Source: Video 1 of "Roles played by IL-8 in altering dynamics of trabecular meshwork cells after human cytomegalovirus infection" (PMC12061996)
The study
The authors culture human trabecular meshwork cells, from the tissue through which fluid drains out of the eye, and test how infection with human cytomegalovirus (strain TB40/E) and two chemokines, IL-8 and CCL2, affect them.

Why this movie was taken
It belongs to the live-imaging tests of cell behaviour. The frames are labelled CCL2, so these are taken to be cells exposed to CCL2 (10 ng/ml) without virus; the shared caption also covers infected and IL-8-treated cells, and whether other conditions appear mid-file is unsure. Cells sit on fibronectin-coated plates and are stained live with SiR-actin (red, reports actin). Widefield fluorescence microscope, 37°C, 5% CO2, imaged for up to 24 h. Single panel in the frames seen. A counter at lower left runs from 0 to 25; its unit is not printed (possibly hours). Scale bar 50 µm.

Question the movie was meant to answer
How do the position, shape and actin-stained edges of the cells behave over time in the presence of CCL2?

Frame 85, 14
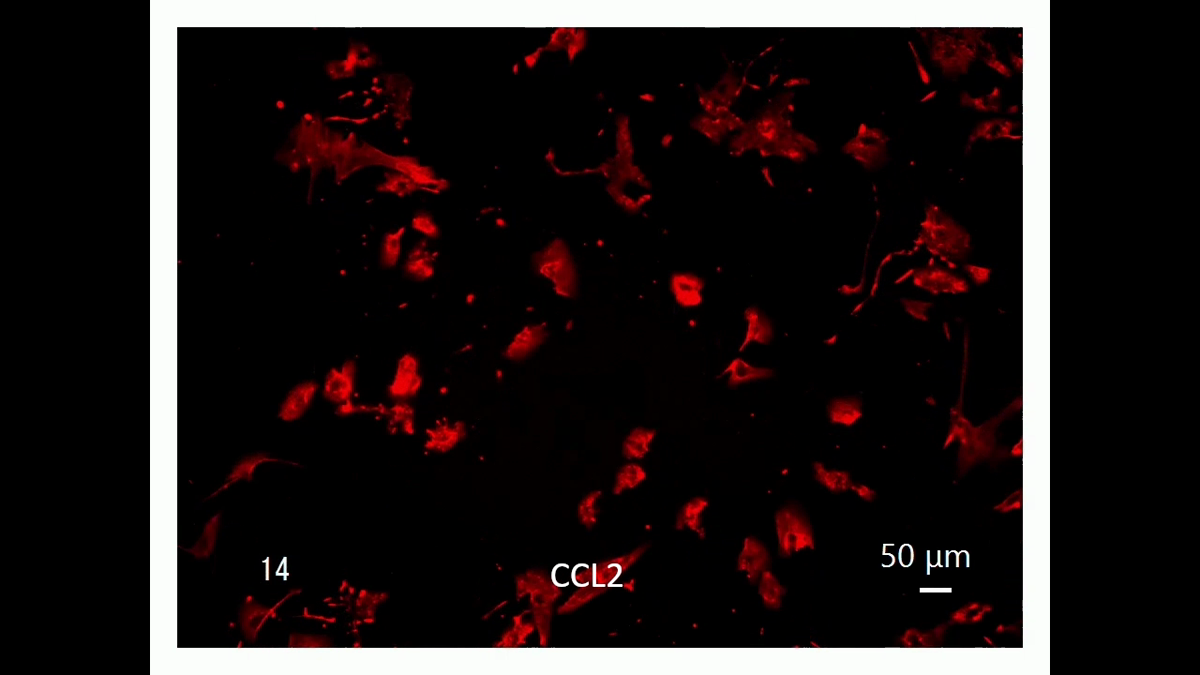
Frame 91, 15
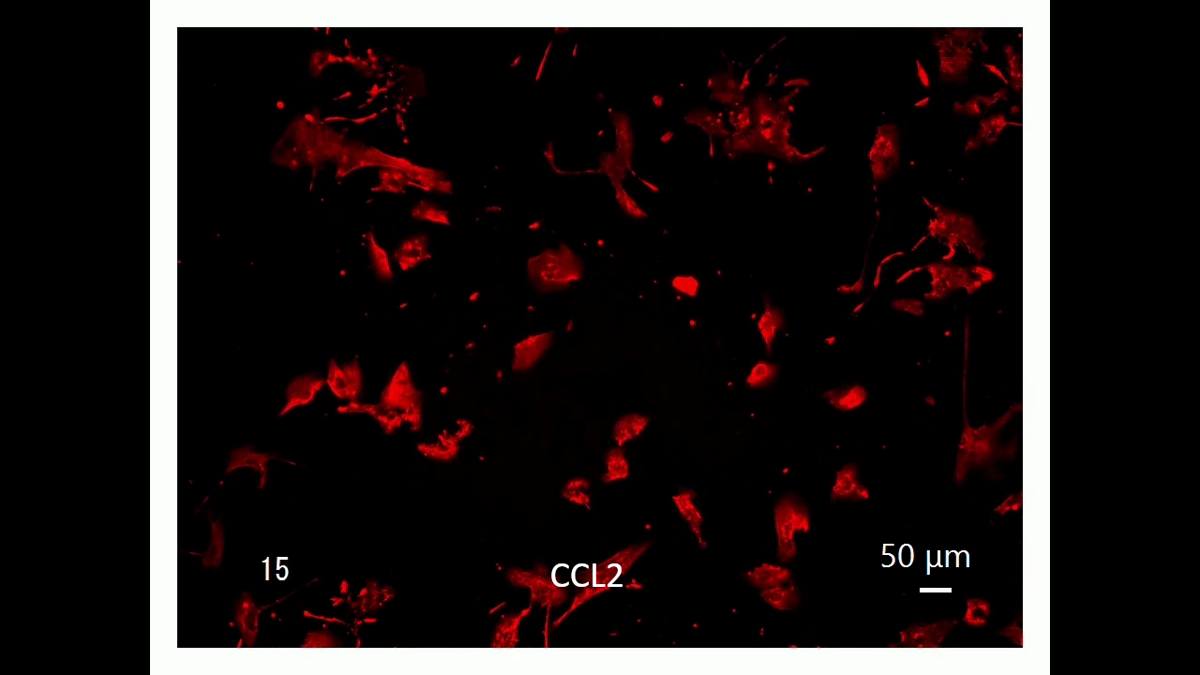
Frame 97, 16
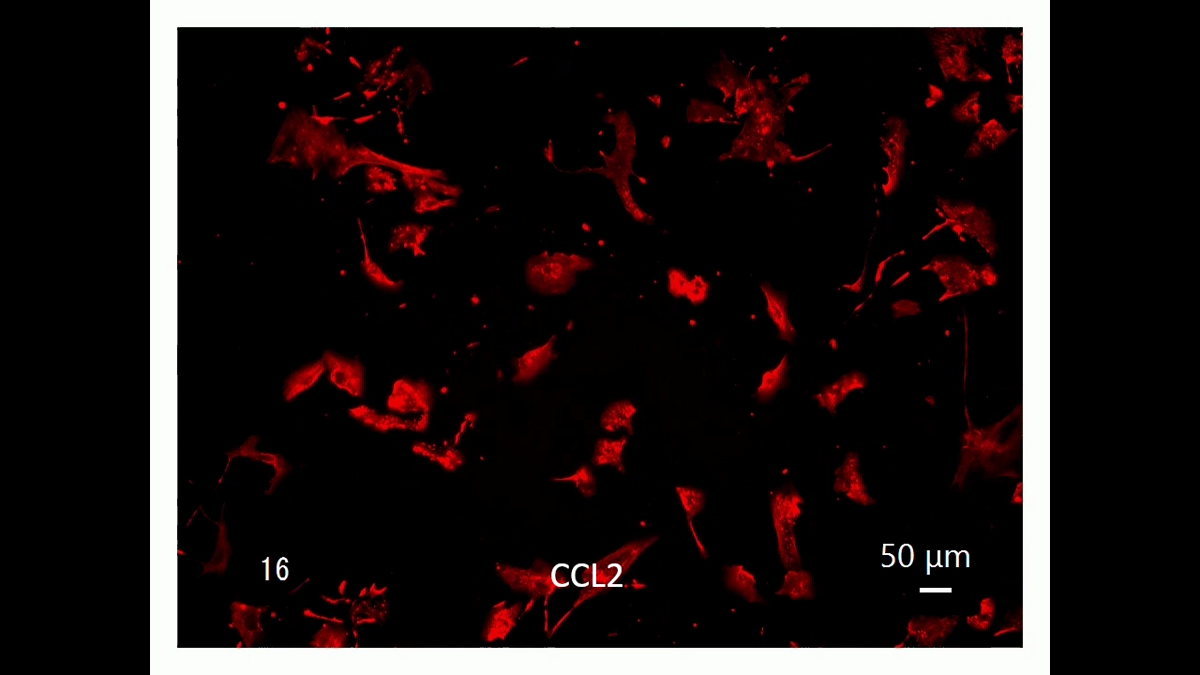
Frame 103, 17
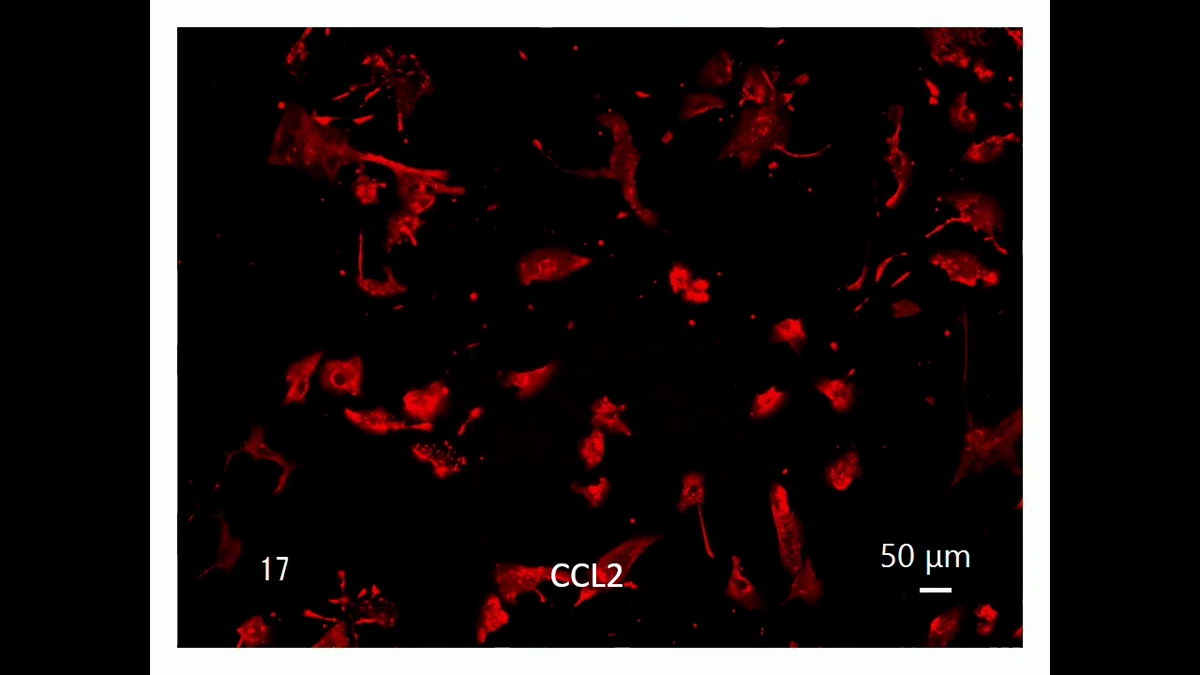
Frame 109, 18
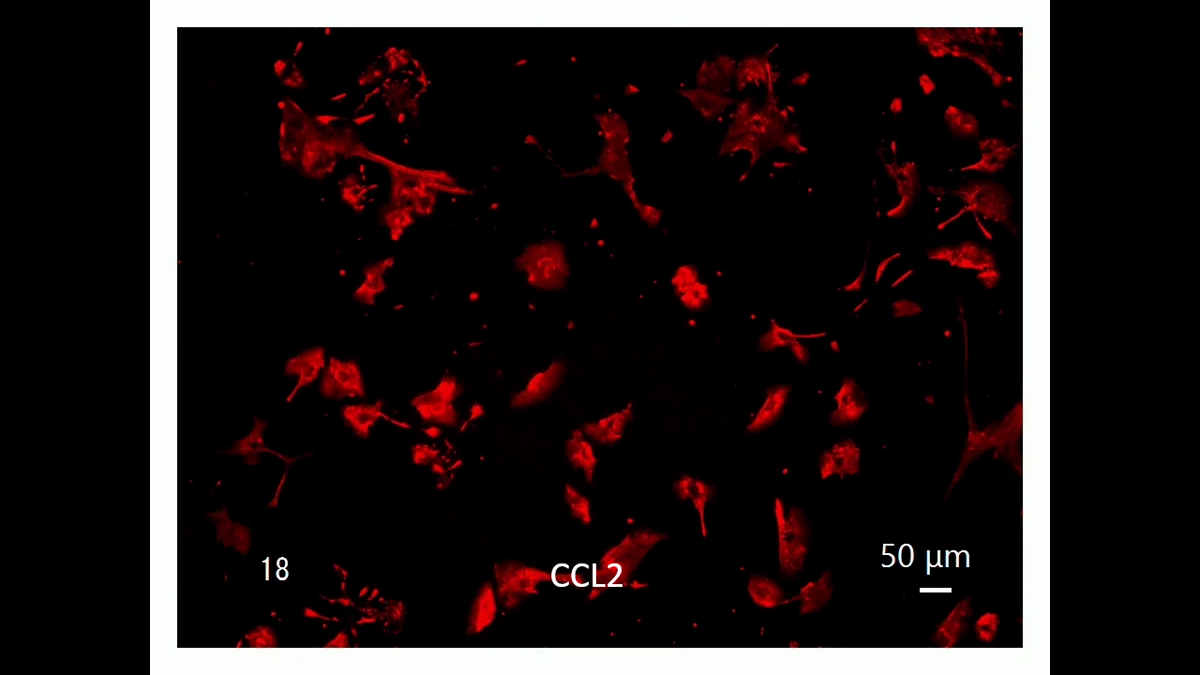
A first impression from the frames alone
A cell that breaks into actin-positive specks may gather itself back into one compact body. Seen: after the clock 9 division, this patch becomes a beaded chain (clocks 12-14). By clocks 17-18 one member is a cluster of separate specks, and at clock 19 a small solid body lies among fewer specks. By clocks 21-22 a compact, actin-rich body occupies the spot, and it is still there at clock 25. Established: cells can bleb and sometimes recover after starting apoptosis (anastasis), and adhesion-held retraction can look like fragmentation. Inference: either the specks were still joined by thin, unlabelled cytoplasm and were pulled back in, or the cell recovered from near-death blebbing. The notes treat fragmented cells as progressive loss and do not mention a possible reversal. A neighbour moving in is a serious alternative because only one image per count exists.

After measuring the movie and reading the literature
The "broken" cell never fully broke up
One daughter cell that seemed to shatter into actin specks and reassemble kept a solid body in every hourly image, so the simplest reading is an ordinary cell edge retracting, although what became of the specks cannot be told.

The proposal was that a cell breaks into actin specks and gathers itself back. The decisive tests, minutes-scale tracking with membrane, nuclear and caspase markers, cannot be run on this file. What the pixels do show is that the single event (1 of 1) was not a complete break-up.

There are 26 independent images. After the division at clock 9, the beaded chain is mostly the left daughter, which becomes an ordinary spread cell. The specks belong to the right daughter, mainly on one side at clocks 17-20. It then becomes a compact body that remains to clock 25. A solid body is present in 13 of 13 images from clock 13 onward, never thinner than 15.2 pixels, about 24 um. Bright components peak at ten at clock 20 and fall to one or two from clock 22.

Several measurements are less comfortable. At clock 19, at a middle threshold, the patch is split into a 332-pixel body and a 232-pixel piece. Successive masks overlap above chance through clock 20, but at the 20-to-21 step the overlap, 0.51, is within chance (95th percentile 0.55). Identity across that hour rests on the neighbour being separately visible before and after, and no other arrival being seen. The signal between specks exceeds a blur model, modestly with the wider blur: this favours faint connecting material without proving it.

The simplest explanation is one-sided retraction of a live adherent cell followed by respreading. Whether the specks were drawn in, covered or shed is untested. Cells with body plus specks were seen in one inspected patch in each of the Media, IL-8 and HCMV movies, so CCL2 is not required. I did not count frequency, and claim no chemokine effect. One HCMV cluster contracted, left pieces behind and became a round, nearly still body, so some speckling may precede death; no complete reassembly was identified.

The source paper does not discuss this, although Fig. 5B shows beaded cells; Fig. 6 and Image1-7 add nothing. The nearest paper opened, PMC7693753, films retracting filopodia and cleaved vesicles in the same cell type with the same dye. PMC7614879 describes respreading along retraction fibres, and PMC6170572 gives precedent for fragment re-fusion after a death stimulus. What is left is a further example at coarse sampling: low interest.

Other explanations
1) Neighbour replacement or an identity swap at clocks 20-21, about 10%. For: overlap 0.51 against chance 0.55 at that step; neighbour touches the patch. Against: at level 130 a body at (422,448) at clock 20 and (431,460) at 21 coexists with the neighbour at (459,425) and (460,427), and both remain to clock 25; no other incoming cell seen. 2) Shed pieces lying beside an intact cell, never reabsorbed, about 10%; in the HCMV movie pieces clearly stay behind when a cluster contracts. This concerns the specks' fate, with the body still intact. 3) Near-death blebbing with recovery, about 4%. For: transient specks, a second 232-px piece. Against: body never lost, similar look without chemokine. No death marker, so not excluded. In HCMV a contracted cluster becomes a round, nearly still body from about frame 98 to 146, so speckling may sometimes precede death; that is not recovery. 4) Blur, display threshold or compression making a thin edge look broken, about 1% as sole cause; it contributes.

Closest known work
Nearest: PMC7693753 (passages opened). SiR-actin imaging of human TM cells every 2 min: anchored filopodial tips are cleaved to leave vesicles and filopodia retract to the cell body, with trails; mitosis also filmed. Same: cell type, dye, actin-positive residues of retraction from an intact cell. Differs: netarsudil study, minutes, single filopodia; here a broad edge over about four hours in a post-mitotic daughter, which adds an example, not a mechanism. PMC7614879 (passages opened): daughters respread along retraction fibres; MCF10A, minutes after mitosis. PMC6170572 (passages opened): apoptotic bodies of HeLa cells re-fuse after staurosporine removal; precedent for the dramatic reading, but with a death stimulus and true fragments. PMC11473597 (not opened; abstract): migrasomes on retraction fibres.

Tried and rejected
First crop missed the patch. Total signal in the hand windows (112k, 104k, 132k, 121k at clocks 18-21) cannot show reabsorption, since windows vary and brightness rises. First control windows were misplaced and one included the timer; discarded. Redone controls show smaller cores (8.2-10.2 px) and 21-28 specks in the lower-left CCL2 field at clocks 19-22, so the measure can register dispersal, but neighbours and faint bodies remain, so they are not clean dead-cell controls. Mask overlap fails as proof of identity at clocks 20-21. Deconvolution and the blur model do not settle connection; the result depends on the assumed blur width.

